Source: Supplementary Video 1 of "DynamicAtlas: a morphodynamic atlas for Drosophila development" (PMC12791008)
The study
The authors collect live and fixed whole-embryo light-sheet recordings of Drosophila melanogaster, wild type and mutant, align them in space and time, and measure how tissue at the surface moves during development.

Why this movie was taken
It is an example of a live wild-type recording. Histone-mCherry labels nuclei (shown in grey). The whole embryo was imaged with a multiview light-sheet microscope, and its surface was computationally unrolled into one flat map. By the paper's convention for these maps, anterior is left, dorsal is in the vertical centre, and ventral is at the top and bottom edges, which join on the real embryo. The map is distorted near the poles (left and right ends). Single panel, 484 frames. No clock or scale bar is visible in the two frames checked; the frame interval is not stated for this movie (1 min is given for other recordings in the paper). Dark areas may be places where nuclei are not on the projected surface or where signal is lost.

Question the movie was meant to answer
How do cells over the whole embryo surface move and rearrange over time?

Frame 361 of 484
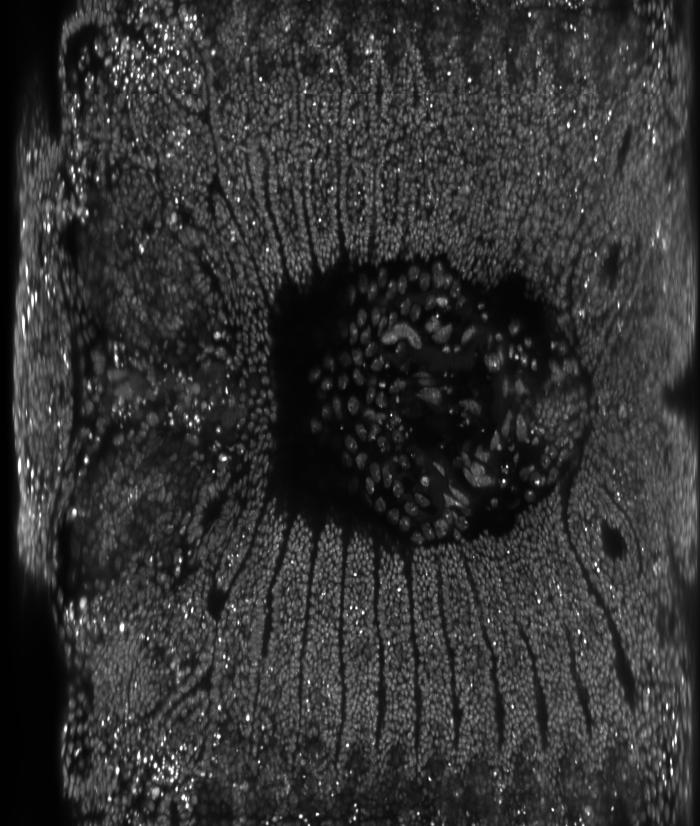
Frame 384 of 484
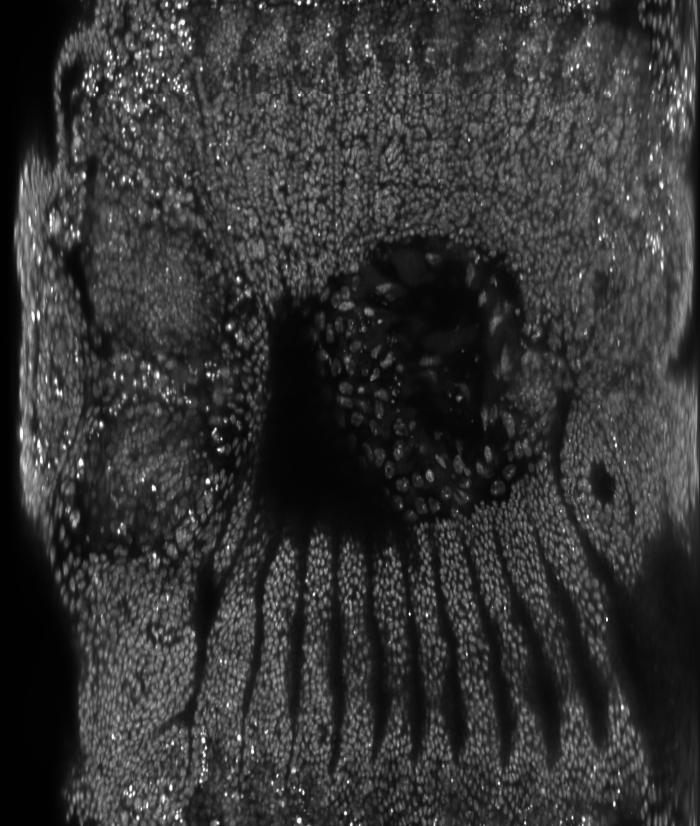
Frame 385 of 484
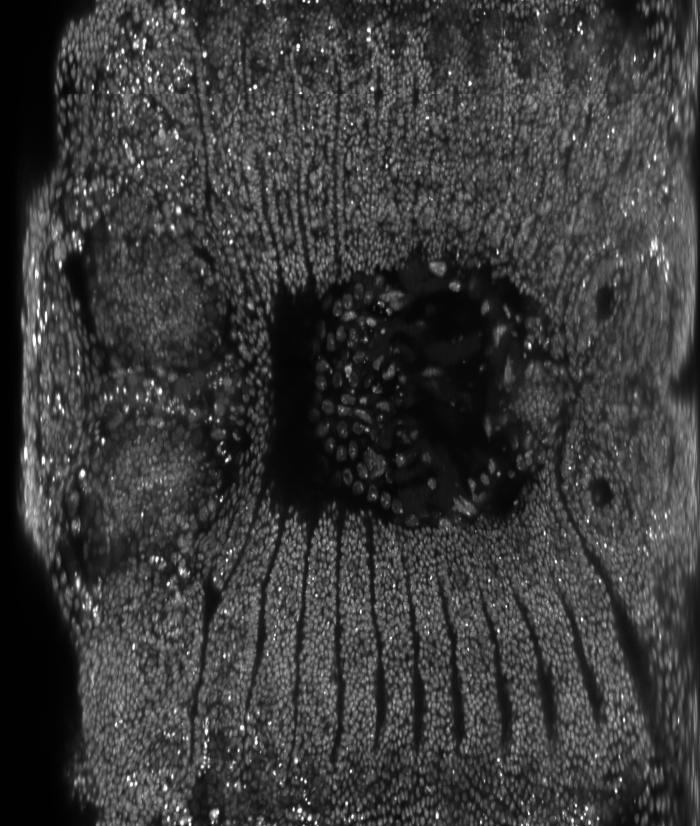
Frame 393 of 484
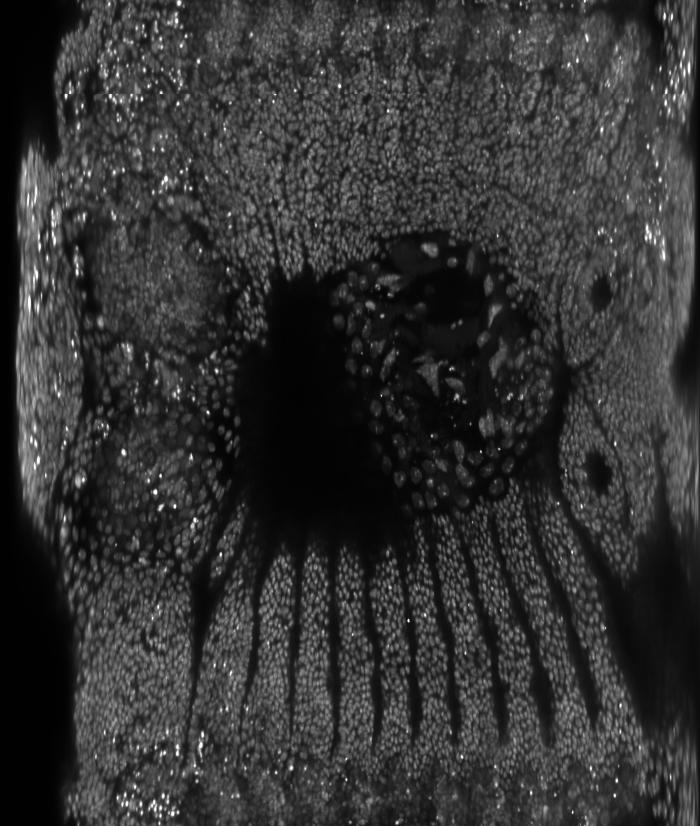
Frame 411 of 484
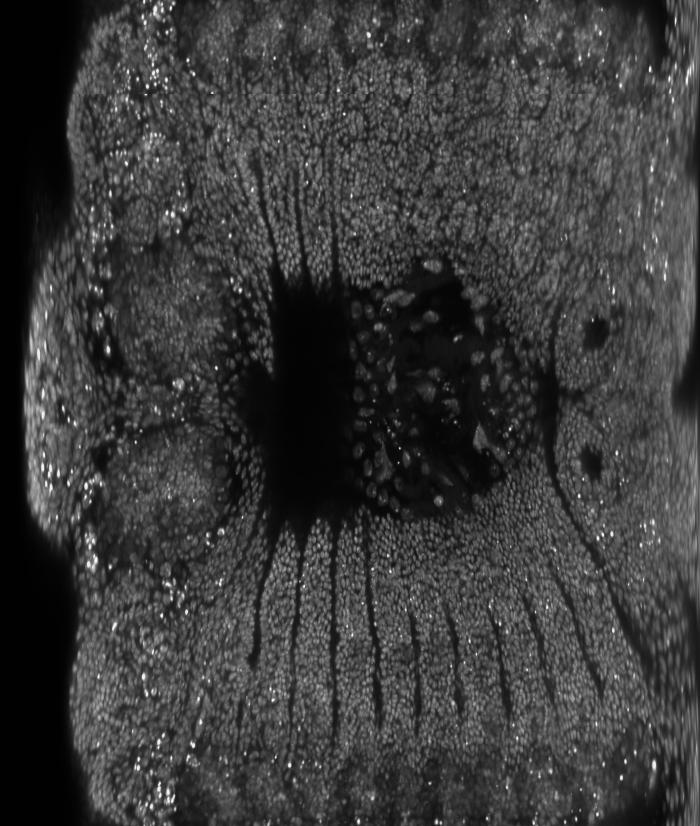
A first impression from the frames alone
Tail epidermis converges dorsally before the trunk opening narrows, then almost stops. Seen: the two pits approach smoothly from about frame 350, and their spacing has fallen by roughly a third before the trunk opening narrows measurably (frames 391-411). By frame 463 the spacing is about a fifth to a quarter of its starting value on the map. It then nearly stalls while the flanks keep closing to frame 484. The trend continues through the jumps in sampled surface. Known: the amnioserosa area is roughly constant for a while after retraction. Inference: the tail may have its own convergence programme, independent of trunk closure tension, with a stop set by A8/spiracle architecture. Map distortion near the pole affects the absolute distances.

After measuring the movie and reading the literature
Tail halves close before the trunk does
In the one fly embryo available, the two breathing-hole pits at the tail moved together faster than the trunk opening narrowed, and stopped once the two tail halves sat side by side; what drives this was not tested.

What could not be tested comes first: there is one embryo (1 of 1), no 3D mesh, no perturbation and no segment marker. The other videos end hours earlier. Independence of the tail from the amnioserosa, and the cause of the stop, are therefore untested.

As germband retraction finishes, the tail carries a pit on each side, presumably the posterior spiracles of segment A8. I tracked both pits through frames 330-484. Their spacing turns over at frames 330-335, earlier than the quoted 350, and falls from 331 to 56 map pixels.

The pits lead the trunk. From about frame 336 to 387 they lose 42% of their spacing, the mid-trunk opening 11-20% depending on column and method, and the rear of the opening 25%. The lead is not there from the first: at 336-350 the opening at x=440 and the pits both shrink by 9%. Slow trunk narrowing is measurable from about frame 370, so the reader's 391-411 is too late. Most trunk narrowing follows 411, when the pits have closed by 60%.

Lateral skin, tracked without opening edges, agrees but weakly. At 350-364 the tail converges at 1.07 +/- 0.41 px/frame and the trunk at -0.14 +/- 0.40; this is the only one of 8 windows where the tail leads by more than two standard errors. The stop is clearer: 0.0 px/frame over 470-484, with trunk flanks still converging at about 1 px/frame over 466-477.

Between the pits lies dense, continuous tissue, by its nuclei epidermis and not amnioserosa: a wedge, presumably A9/A10, between two groove-bounded lobes. Its front edge shrinks to nothing by about frame 387, where the lobes meet. A seam then lengthens rearward, and the wedge ends up behind the lobes. The approach does not stop at first contact: it speeds up again at 396-408 and dies away only as the lobes come fully side by side. Contact as the stop is thus a timing inference.

The force is open. Graded narrowing of the opening fits pull from the rear canthus; the early turnover fits the end of retraction flow. Projection switches are severe but cannot create lobe contact or a seam; absolute distances near the pole are distorted.

The source paper does not report this in its searched text, Fig. 3, Extended Data Figs 2 and 8, Supplementary Information or Peer Review File. The nearest opened paper, PMC9553006, measures hole length between canthi. What remains new is the relative timing and sequence in one embryo: a new case of a known kind.

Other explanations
1. Rear-canthus closure: amnioserosa pull and zipping run ahead at the rear and the pits ride along. FOR: graded narrowing (x=520-535 -25%, trunk 11-20% by 387). AGAINST: pits lie behind the opening with dense tissue between them. Untested by perturbation. Probability it supplies most of the force: 0.4.
2. Continuation of retraction flow around the pole. FOR: spacing turns over at 330-335 as retraction ends, without a pause; trunk and pits narrow by the same 9% at 336-350. AGAINST: second speed peak at 396-408, some 65 frames later. Probability for the early part (330-380): 0.4.
3. Map distortion or surface switching. FOR: near-pole map, switches inside the key interval. AGAINST: little AP movement of the pits, trend continues in both projection families, and lobe contact and a seam are changes of topology. No mesh to test it. Probability as main cause: 0.07.
4. Pull from tracheal trunks. These shift dorsally during closure (PMC13260368, which argues that trunk movement depends on the epidermis). Not visible with a nuclear label. Probability 0.1.
5. Stop as a measurement floor. AGAINST: at 470-484 two separate dark pits and a seam are visible. Probability 0.05.
Force sources 1, 2 and 4 can act together, so values do not sum to one.

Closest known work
NEAREST OPENED: PMC9553006 (passages): wild-type dorsal hole length from canthus to canthus, early and late closure rates. Same process; it does not, in the passages read, measure the tail behind the canthus. LEFT AS NEW: relative timing of pit spacing against trunk width, and the sequence wedge narrows - lobes meet - seam lengthens rearward - spacing stops, in one embryo.
PMC2882433 (passages): states closure movement is believed collective and uniform; segment boundary remodelling; no hit for A8 or posterior spiracle.
PMC10504328 (passages): A8 gene network of the spiracle; same structure, passages concern gene network, not movement.
PMC13260368 (passages): whole-embryo SPIM of tracheal trunks moving dorsally with epidermis; no spiracle passage found.
PMC8411571 (passages): amnioserosa contraction; no relevant tail passage.
PMC9148979 (abstract opening only, not opened): lateral epidermis resists amnioserosa pull.
Established knowledge, not checked here: spiracles end close together dorsally and closure zips from both canthi. Classical monographs and closed papers were out of reach.

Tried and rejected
Automatic dark-area masks: surface switches leak the mask into grooves or the map edge (area jumps from about 83,000 to 140,000 px). Time-smoothed intensity edges: used only to frame 387; later they mix projections, and after about 457 the opening darkens and widths rise, opposite to closure; so late flank closure rests on lateral patches. Nuclear-density widths: 6-px steps, noisy (x=440 reads 252 at 381 but 282 at 387); x=520 after frame 383 unreliable because of the A7/A8 groove. Smooth approach: rejected, two fast phases. First contact of the lobes as an immediate stop: rejected, approach speeds up again at 396-408. Wedge widths are by eye.

